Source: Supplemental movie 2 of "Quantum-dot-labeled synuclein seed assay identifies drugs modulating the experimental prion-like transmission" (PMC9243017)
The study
The authors label preformed fibrils of alpha-synuclein ("seeds") with quantum dots, inject them into the right striatum of adult C57BL/6J mice, and film the seeds in living brain slices to test which drugs affect their movement.

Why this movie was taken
It is part of the drug tests. Coronal slices, 200 µm thick, were cut 1 h after injection and kept at 37 °C. The same slice was to be recorded before and from 30 min after bath application of dynasore (80 µM), an inhibitor of clathrin- and dynamin-mediated endocytosis. The region analysed in these tests is where the corpus callosum exits into the hemisphere opposite the injection. Only the quantum dot signal (emission about 705 nm) reports seeds. Captions on the frames name the condition; in tracking parts, purple circles appear to mark spots detected by TrackMate and coloured lines their paths, with colour probably giving speed. Recordings were made every 20 s; no clock or scale bar is visible in the frames checked. The exact order of segments is unsure.

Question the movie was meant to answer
Does dynasore change the number or the movement of the labeled seeds in the slice, and if so how?

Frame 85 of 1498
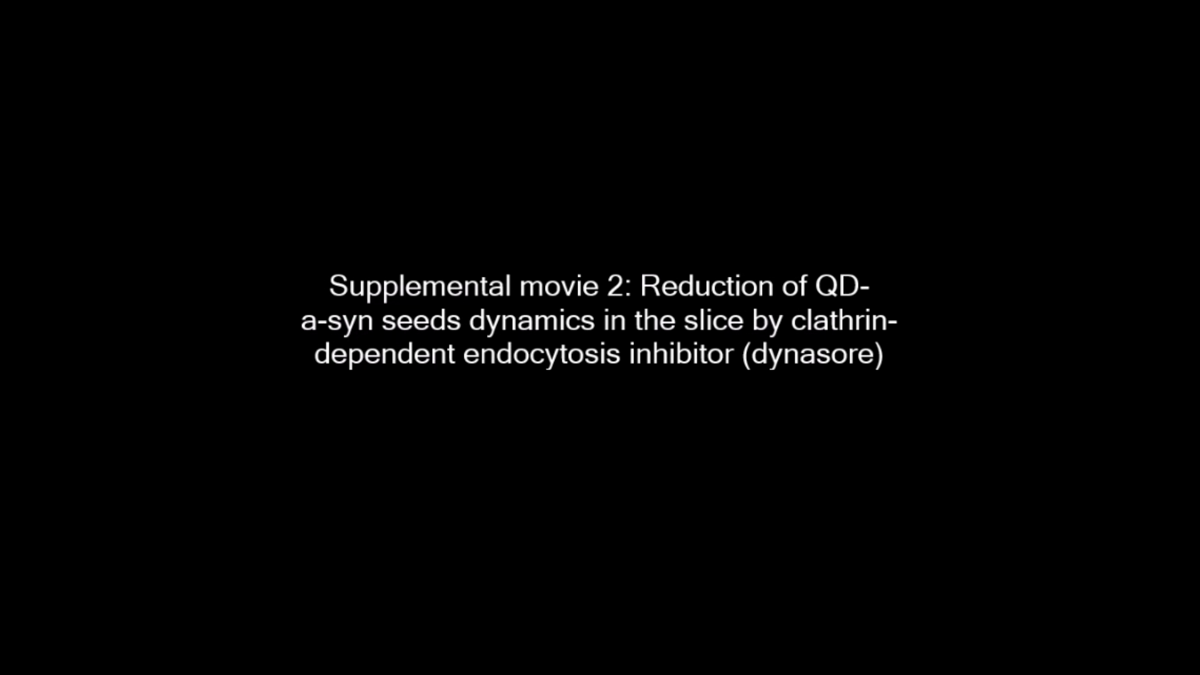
The system is a living slice of mouse brain in which alpha-synuclein fibrils, injected into the right striatum, may spread along the corpus callosum, the axon bundle joining the hemispheres. Each seed carries quantum dots, so the signal reports the seed itself and not the axons, glia or vesicles around it. A seed could drift through the narrow extracellular space, stick to cell membranes, or be taken up. In clathrin-mediated uptake, clathrin coats an inward-folding pit and the GTPase dynamin cuts its neck, releasing a vesicle into the endosomal system; in axons, kinesin and dynein can then haul such cargo along microtubules. Dynasore blocks dynamin's GTPase activity, so pits should stall before release. If moving seeds are mostly endosomal cargo, fewer should travel; if they mostly diffuse outside cells, movement should change little. Dynasore also hits dynamin-dependent uptake without clathrin, and in other cells disturbs membrane cholesterol and actin, so slowing alone would not prove a clathrin route.

No tissue is shown yet: this title card announces "reduction" of seed dynamics by dynasore, which is the authors' conclusion. The seeds' state, before or after the drug, cannot yet be judged.

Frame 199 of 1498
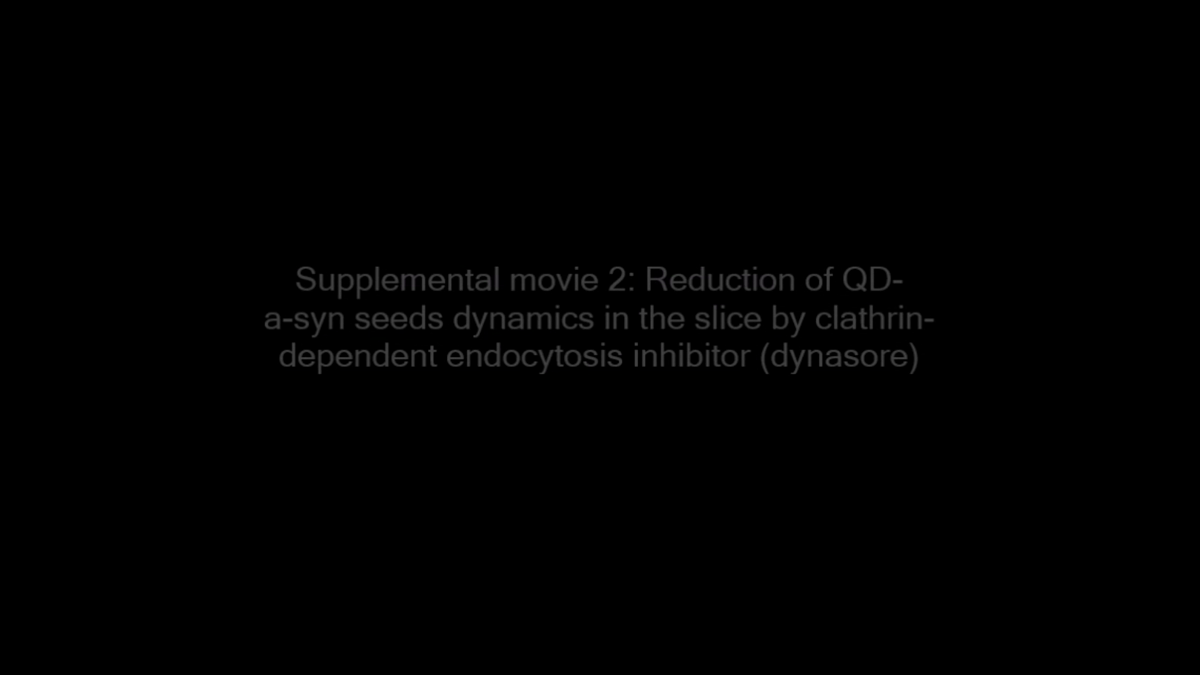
The seeds and the slice remain unseen: only the title card is shown, now fading out, so this interval says nothing about seed number or movement, with or without dynasore.

The first tissue to appear should be read with the sampling in mind. At one image every 20 s, a vesicle pulled by kinesin or dynein at about 1 µm/s, a typical speed for fast axonal transport in other neurons, would travel some 20 µm between images and could look like a jump or be lost by the tracker. Seeds followed smoothly from image to image are therefore probably slower: diffusing in a confined space, tethered to membrane, or riding cargo that pauses often. The untreated recording has to set that baseline, because a drop after dynasore means little unless the same slice held mobile seeds beforehand.

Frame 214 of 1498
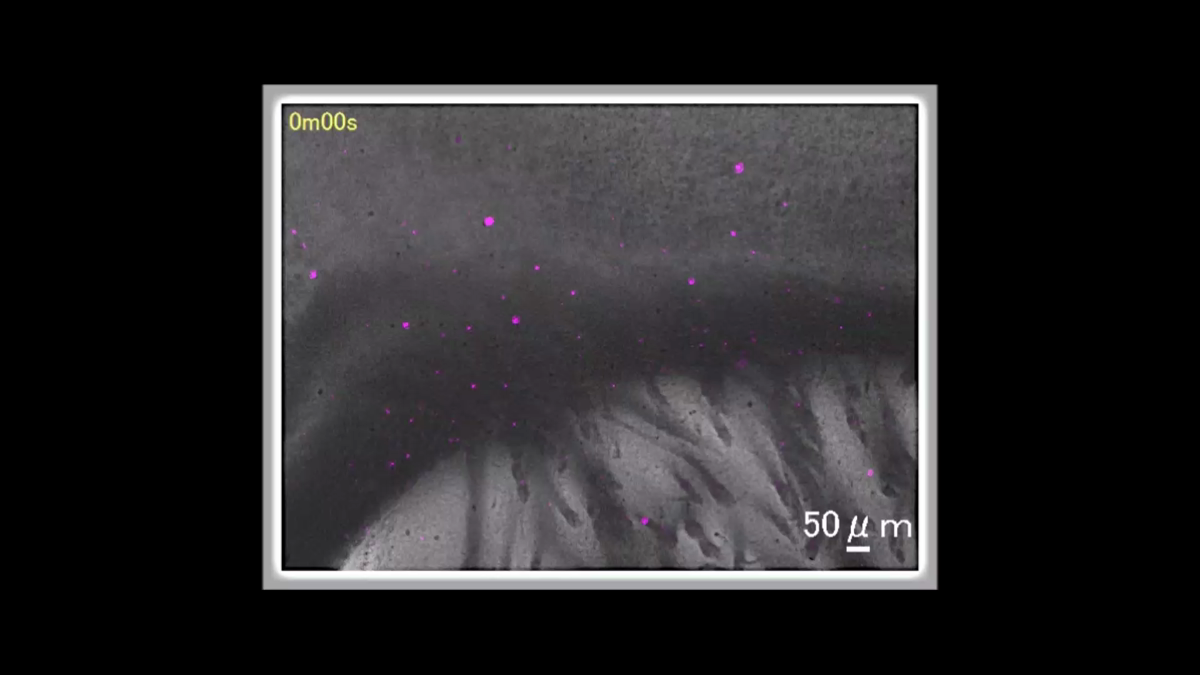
The seeds have already spread through this living slice when the recording opens: quantum dot spots lie along the corpus callosum, with others in the cortex above and the striatum below. The callosum looks dark, probably because its packed myelin scatters transmitted light; the dark streaks in the striatum are myelinated fibre bundles between paler, cell-rich tissue.

Many faint, small spots lie in the callosum, whereas several of the largest sit outside it. By the scale bar the largest span roughly 20 µm, far more than one endosome, so they are probably seed clumps enlarged by blur or saturation. If this is the hemisphere opposite the injection, seeds crossed millimetres in about an hour. Fast axonal transport could manage that, but so could fluid pushed along the tract by the injection, and slicing can smear seeds over the surface.

The clock reads 0m00s and no caption names the condition, so movement and drug effect cannot yet be judged.

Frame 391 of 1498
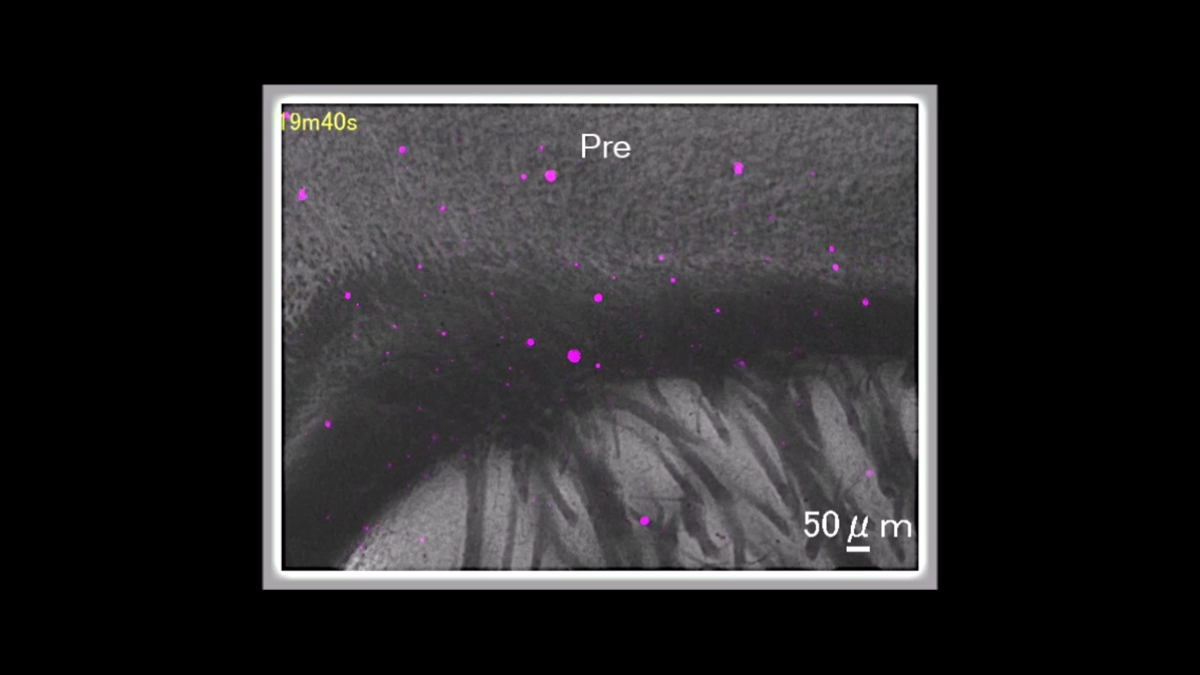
Before dynasore, a stream of seeds already runs along the callosum and its cortical border, so there is a baseline ("Pre") for the drug to change. The steep limb at the bend is most likely where the callosum rises from the midline, so the stream heads away from the midline, deeper into this hemisphere. Individual seeds cover 300-570 µm at about 0.5-0.65 µm/s. Others leave for the cortex: a large clump moves about 160 µm obliquely toward the pia at 0.14 µm/s. Several seeds hold their place for nearly 20 minutes, including two in the striatum and a large one in the cortex, probably tethered, so slice drift is not the cause.

Motors carrying endosomes with pauses could average these speeds, but fluid pushed from the injected side would run the same way. A clump truly 20 µm wide would diffuse too little and could not fit in a callosal axon.

Focus shifts deeper into sharp tissue during the first minute, which may explain some early arrivals. Later, at about 17-18 minutes, one clump near the callosum-striatum border roughly triples in apparent area while neighbours do not. Seeds may have joined there, but overlap in depth is possible.

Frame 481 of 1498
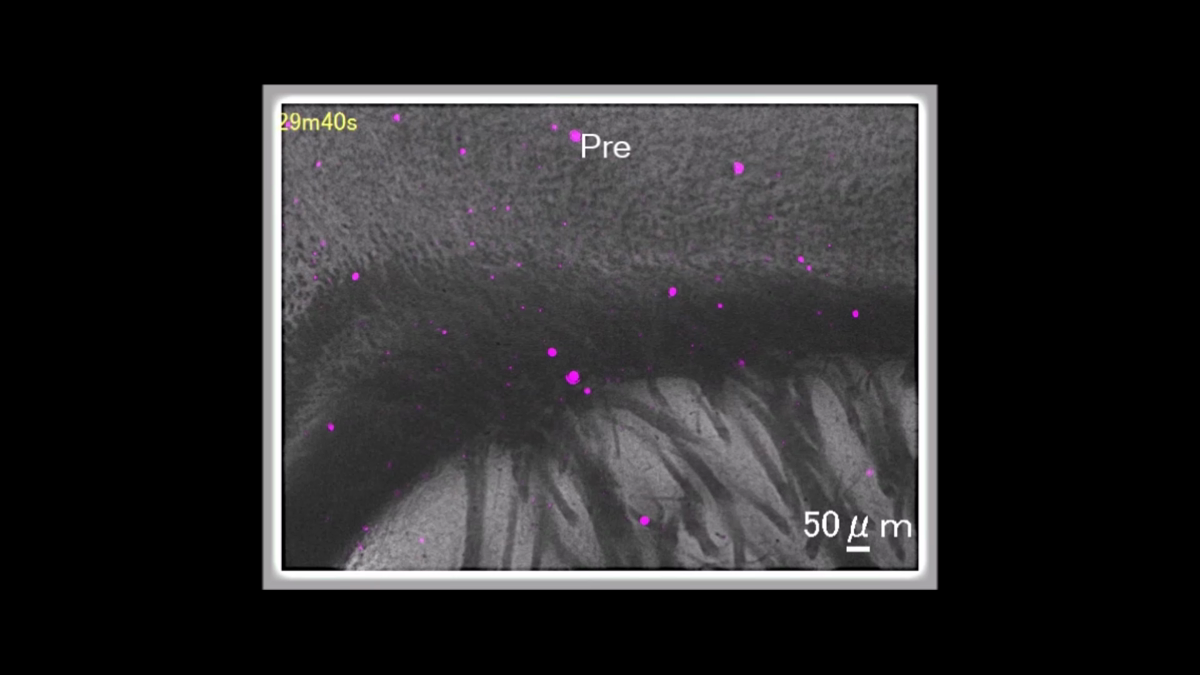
Before dynasore, the seeds stay mobile for the full half hour. Most still head away from the midline along the callosum and its cortical border, but side branches are now clear. A large callosal seed covers about 155 µm along the tract in 10 minutes (0.26 µm/s), while small seeds near the border go faster, about 0.5-0.8 µm/s. Near the medial bend seeds climb toward the pia, and some small ones pass from callosum into cortex. Deeper in the callosum, the largest clump shifts about 45 µm toward the striatum, while a seed farther out along the tract creeps back toward the midline.

One uniform current or slice drift cannot explain this. Motor transport could, but large and small seeds often move together and cross a tissue boundary, so eddying fluid in or over the slice remains likely. The pace is already slackening: travellers' median speed over 3-minute spans falls from about 0.30 µm/s in the first 10 minutes to 0.19 in the last 10. The seeds that stay still in striatum, cortex and callosum are probably attached, perhaps at another depth. Dynasore has to be judged against both groups and against this decline.

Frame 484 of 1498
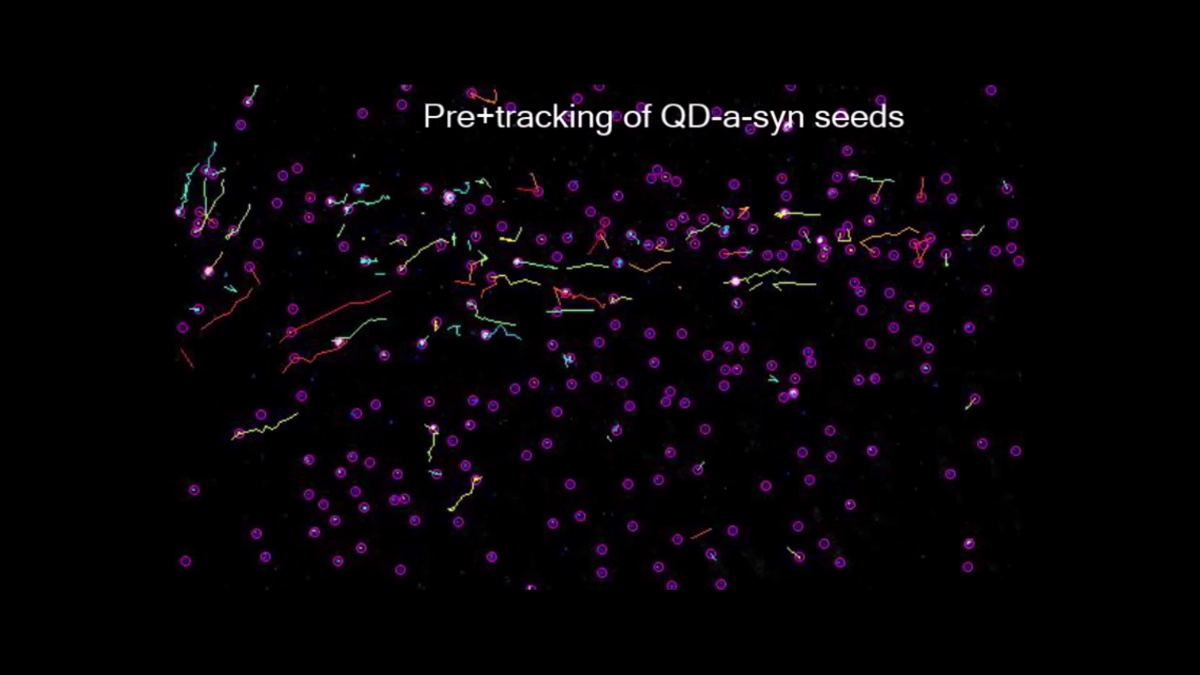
No drug has been added: this is a tracking view labelled "Pre", presumably of the same recording. Its tracks suggest that untreated seeds move mainly in a band, along paths that run lengthwise and then bend obliquely. This resembles the callosum's course, but the tissue is hidden and the crop may differ, so the match is inferred. Seeds beyond the bend have steeper tracks, fitting the earlier drift toward the pia.

Long, nearly straight paths mean directed movement rather than free diffusion. Axonal motors could produce them, but so could fluid channelled between parallel fibres; still tracks alone do not show direction. Short, jagged tracks probably mark tethered or confined seeds, while sharp zigzags among crowded spots may be linking errors.

Most circles have no visible path. Some probably mark attached seeds, but others surround almost no signal and may be noise or brief detections, so the circles give neither a seed count nor an immobile fraction for judging dynasore.

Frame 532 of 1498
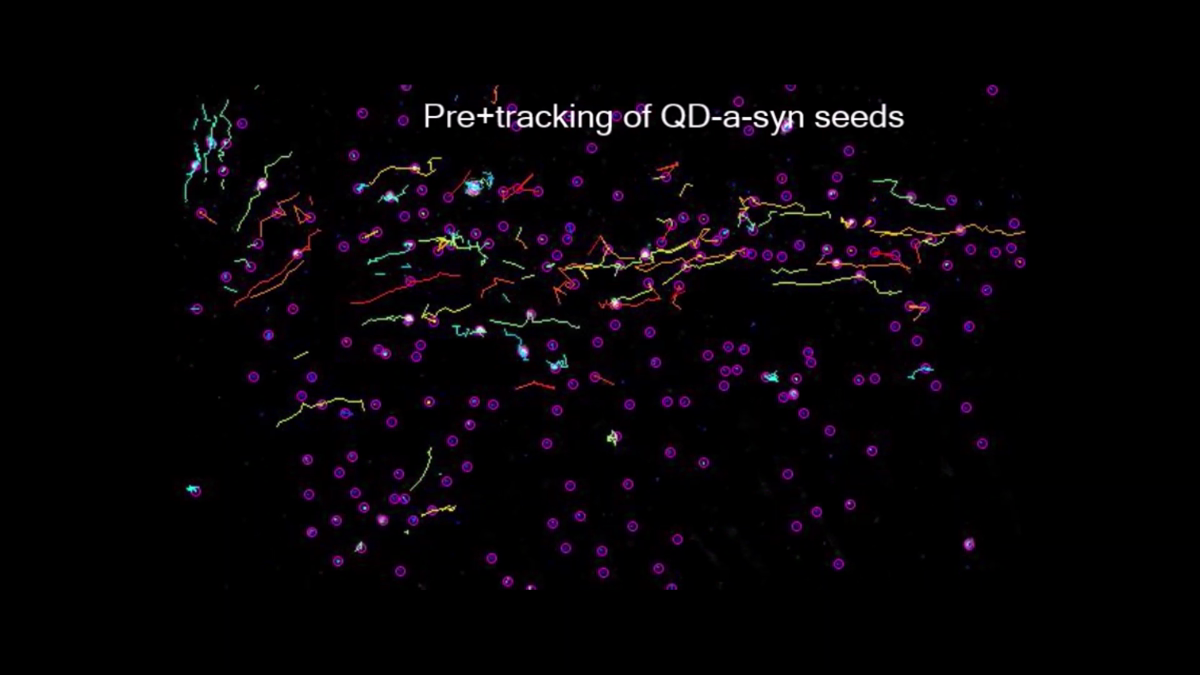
Untreated seeds travel along the band predominantly in one direction, away from the midline. Spots in the callosum-like band advance steadily along their tracks, in a view that is a cropped copy of the slice in the same orientation. At the medial bend, seeds climb obliquely or steeply, presumably toward the pia. Below the band, two seeds instead move deeper, likely toward the striatum, so the tissue is not simply sliding. Other seeds there keep their positions, as expected if attached.

Neighbours on nearly parallel paths differ in speed: one seed near the bend advances clearly faster than a bright one beside it. Individual motor-driven cargo could do this, but so could sheared fluid flow. The shared direction does not decide between them. Seeds loaded on the injected side would travel this way by kinesin in axons of neurons there, by dynein in crossed axons of cortical neurons on this side, which reach the opposite striatum (PMC6872499), or in fluid spreading from the injection.

One large clump creeps and jitters under several overlapping tracks, so the tracker probably counts it more than once, which could inflate any before-and-after dynasore count.

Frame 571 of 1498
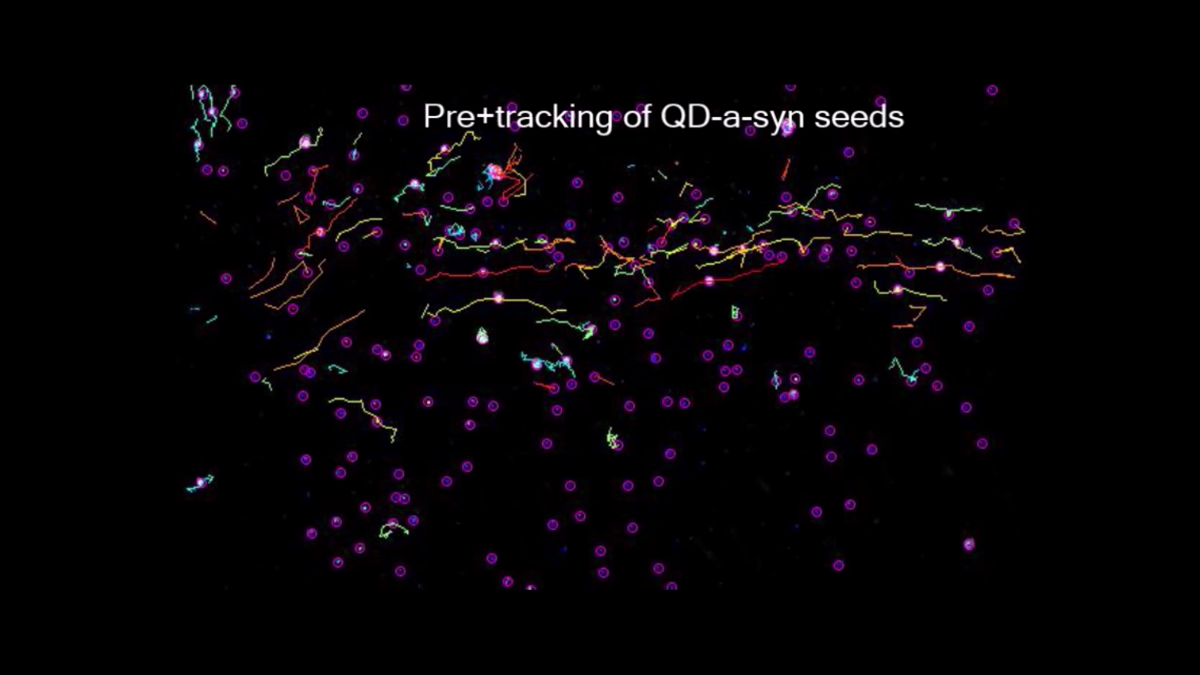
Before dynasore, the seeds keep moving steadily along the callosum-like band. Several advance away from the midline without reversing, while seeds at the medial bend continue to climb obliquely, presumably toward the pia. Near the band's lower edge a bright seed passes close above another of similar brightness that stays almost in place. Earlier, the stationary seed had a short track leading in from its medial side; now only a compact knot remains, so it has probably stalled. That suggests mobile seeds can become held, by membrane or matrix binding, by obstruction or, if they are inside an axon, by a pause in transport.

Neighbours farther along the band also differ more than twofold in distance covered, which fits either individual cargo or fluid moving unevenly through the tissue.

Below the band, many circles persist at the same positions, so these mark stable features rather than noise, probably attached seeds, although fixed autofluorescence remains possible. Yet detections are thinning without any drug, from roughly 240 at the start of this tracking view to about 175-180. Fading or focus probably drops the faintest ones below threshold.

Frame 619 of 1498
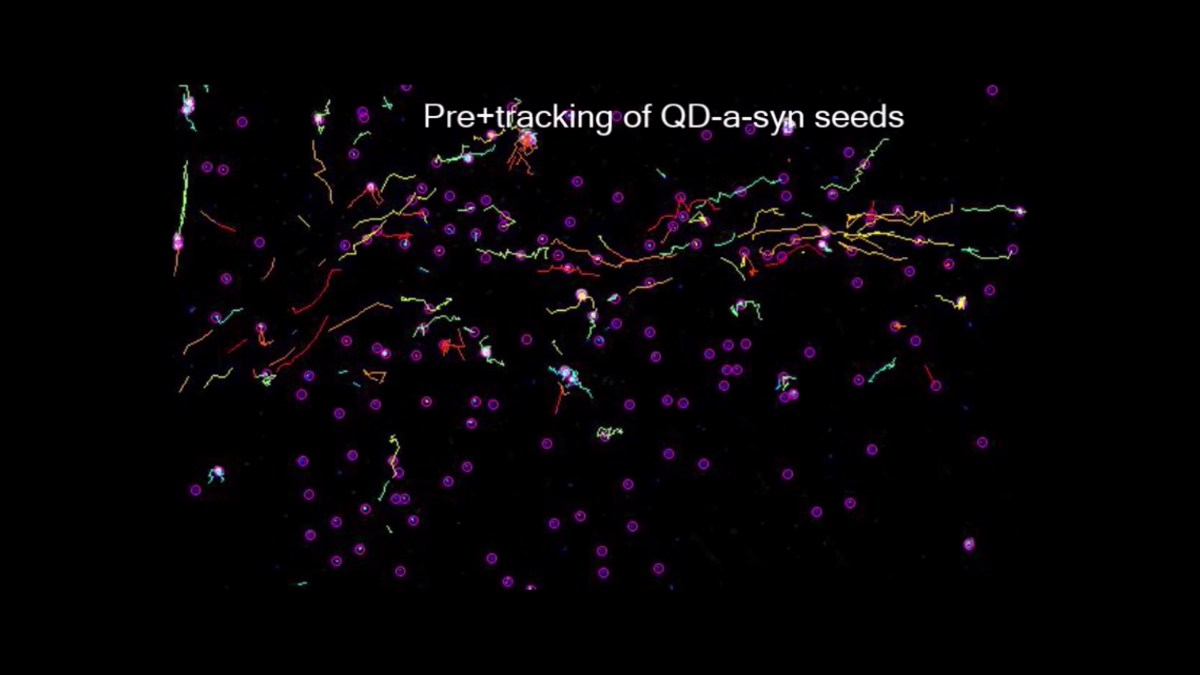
Untreated seeds are still moving away from the midline, but not at constant speed. The bright seed that had passed the held one near the band's lower edge now slows almost to a halt, then shifts toward the cortex. A seed above it slows too, while two bright seeds farther along the band keep advancing and their paths draw together. So the slowing is not shared by the whole slice. Endosomal cargo pausing or switching motors could do this, as could a seed snagging on matrix or entering slower fluid.

At the medial bend, a seed climbs steeply, presumably toward the pia, while one below the band continues deeper, so movement still fans out. The held seed only creeps, supporting the earlier reading of a stall.

Two neighbouring clumps below the band close their gap until they overlap. They may have touched or simply lie at different depths; fusion is not shown. Dynasore therefore has to be judged against seeds that already pause on their own.

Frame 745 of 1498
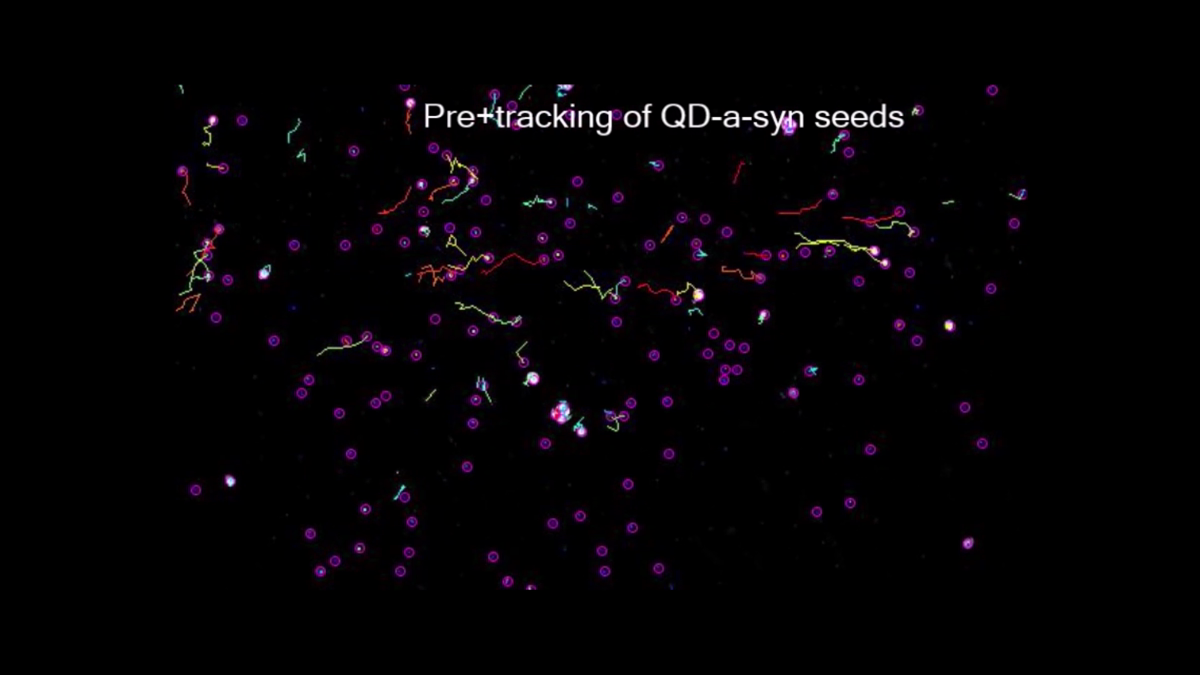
Untreated seeds now follow the bend of the callosum. A group enters along near-parallel oblique paths from the deeper, midline side, then turns into the band and continues outward into the hemisphere. This is the direction expected for seeds arriving from the injected side. Only the outermost, steeply rising seed is clearly heading for the pia. Fibre geometry therefore probably guides the group, whether motors carry them inside axons or fluid pushes them between axons. Several arriving together leans slightly toward flow.

Stops can also be reversible: a bright seed at the band's lower edge barely moves at first, then advances steadily away from the midline. Transport with pauses or release from a snag would fit. Below the band, the large clump and its neighbour creep deeper, while many dimmer spots stay fixed, as expected if attached.

Detections have fallen by about 40% since this tracking view began, from roughly 240 to 145, with spots below the band lost in similar proportion. No drug has been added, so fading, focus or detection alone can thin the count. Tracks shorten everywhere by the end while seeds still advance, probably because the tracking display is running out; this is not an arrest.

